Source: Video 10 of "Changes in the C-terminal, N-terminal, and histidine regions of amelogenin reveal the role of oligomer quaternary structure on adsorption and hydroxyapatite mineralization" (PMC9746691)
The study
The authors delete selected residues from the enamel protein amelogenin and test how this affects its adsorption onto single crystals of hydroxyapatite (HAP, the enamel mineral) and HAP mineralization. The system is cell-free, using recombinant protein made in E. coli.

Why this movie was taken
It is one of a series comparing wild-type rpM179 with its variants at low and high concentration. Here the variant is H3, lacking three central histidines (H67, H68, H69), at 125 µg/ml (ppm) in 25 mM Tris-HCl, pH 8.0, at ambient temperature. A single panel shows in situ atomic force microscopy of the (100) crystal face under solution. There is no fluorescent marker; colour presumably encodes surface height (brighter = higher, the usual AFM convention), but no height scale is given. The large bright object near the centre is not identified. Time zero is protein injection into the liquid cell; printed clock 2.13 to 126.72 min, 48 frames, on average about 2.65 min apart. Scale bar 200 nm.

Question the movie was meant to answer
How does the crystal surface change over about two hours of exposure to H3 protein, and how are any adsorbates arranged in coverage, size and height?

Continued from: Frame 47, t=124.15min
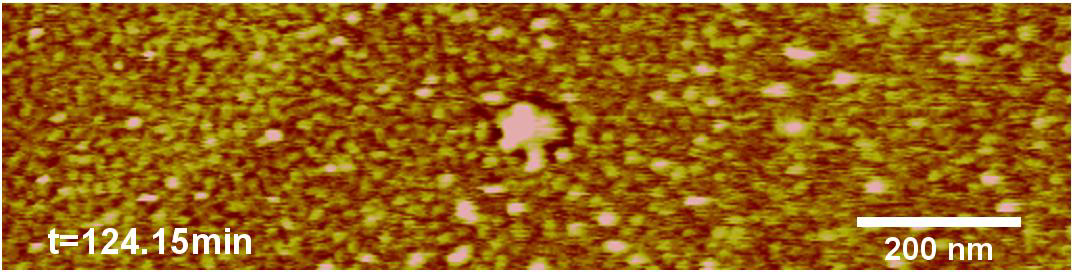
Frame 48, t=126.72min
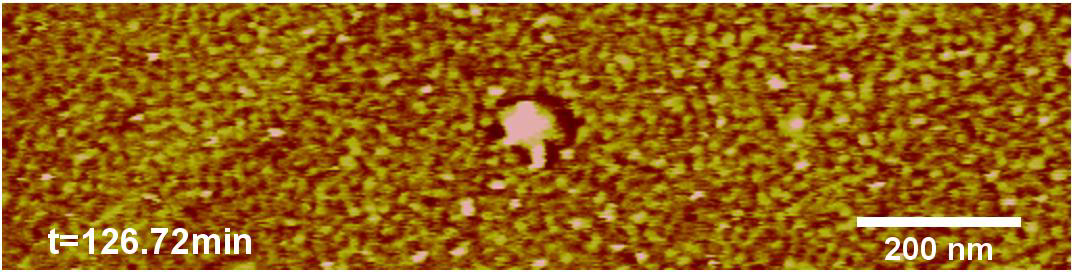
The H3 layer ends the movie full and granular, with about 60 tall grains still scattered on it in the tracked area. Many look smaller or fainter than at 124.15 min, but several persist in place, including the distant group to one side of the tall particle, and the film between them looks crisper. A shift across the whole face fits a sharper tip contact better than many oligomers shrinking together.

The particle's streaked flank is now compact, and the low band there widens from about 10 to 25 nm. The border grains hold their spacing from the tail, so the film has not retreated; the flank has drawn in by 10-15 nm. Loose protein may have detached, or the tip may simply be tracking better. The tail stays attached at about 30 nm.

Overall, H3 probably binds within minutes as small oligomers and saturates the face as a layer of 10-20 nm grains. From about 45 min it then slowly adds taller grains on that layer, from about 10 to about 60 in 0.26 µm², most of them staying where they land. The film beneath keeps much of its grain pattern between successive scans but loses it over roughly 20–40 min, so its oligomers probably rearrange or exchange, unless the tip itself nudges them. Absolute thickness remains unresolved.

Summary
Amelogenin, the main enamel matrix protein, binds hydroxyapatite and self-assembles. Here H3, lacking three central histidines, met one (100) face without cells or other matrix proteins. At 2.13 min the face carried a patchy, interconnected film, probably H3 already adsorbed as small oligomers; no pre-injection scan exists here, but the bare face at time zero in the companion H2 movie is smooth. Most gaps closed by 4.35 min and the face was evenly textured by about 7 min. By 13.43 min crowded grains 10-20 nm across covered the face, and an apparent crystal step beneath them kept its contrast to the end, so protein coated both terraces. Coverage then stayed on a plateau, as expected when free mineral sites run out. From about 45 min a second, slower process showed: taller grains accumulated on the full film, from about 10 in 0.26 µm² at 43.07 min to 45 at 76.30 min and 50-66 after 99 min, levelling in the last 15 min. The unidentified tall particle persisted, with a tail that lengthened to about 30 nm by 22-25 min.

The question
The movie answers this largely. Coverage is patchy at 2.13 min, nearly continuous by 4.35-7 min, then full through 126.72 min apart from the low rim around the tall particle. Laterally, the adsorbate is a disordered, crowded layer of 10-20 nm grains, on which scattered taller grains, mostly about 10-15 nm and a few 20-25 nm across, build up to cover nearly 3% of the face. Tip shape may broaden these widths. No continuous second layer or field of nanospheres forms. Height is known only relative to the step: the film's relief is about two step heights, and the tallest grains reach at least seven. In companion movies at the same concentration, the wild-type film shows no comparable rise in tall grains, whereas H2 builds an extensive second tier. H3 therefore seems intermediate, though each condition is one movie with its own tip and unstated height scale.

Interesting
1. Tall grains accumulate long after the film fills. H3 oligomers probably lodge on the film or in its defects, as a slow start to a second tier. I am fairly confident, because grains appear one by one at different times while the step contrast stays nearly constant and film texture rises only modestly; a tip or scale change would lift them together. Protein swept up by the tip is still possible. A protein-free rinse at about 40 min should stop the accumulation.

2. Tall grains mostly stay in place, yet the film between them loses its grain pattern over about 20-40 min, and successive scans grow more alike as time passes. Film oligomers may exchange or rearrange and gradually settle. Confidence is moderate, since repeated scanning could move them. Labelled protein added after saturation, or scanning far less often, would separate these.

3. The tall particle keeps a low rim that narrows and reopens, while its attached tail alternates between hooked and straight. The rim could be a local gap in the film and the tail a flexible protein strand. Confidence is low, since tip tracking could produce both. Rotating the scan direction, varying force, imaging protein-free controls and adding protease would test these ideas.

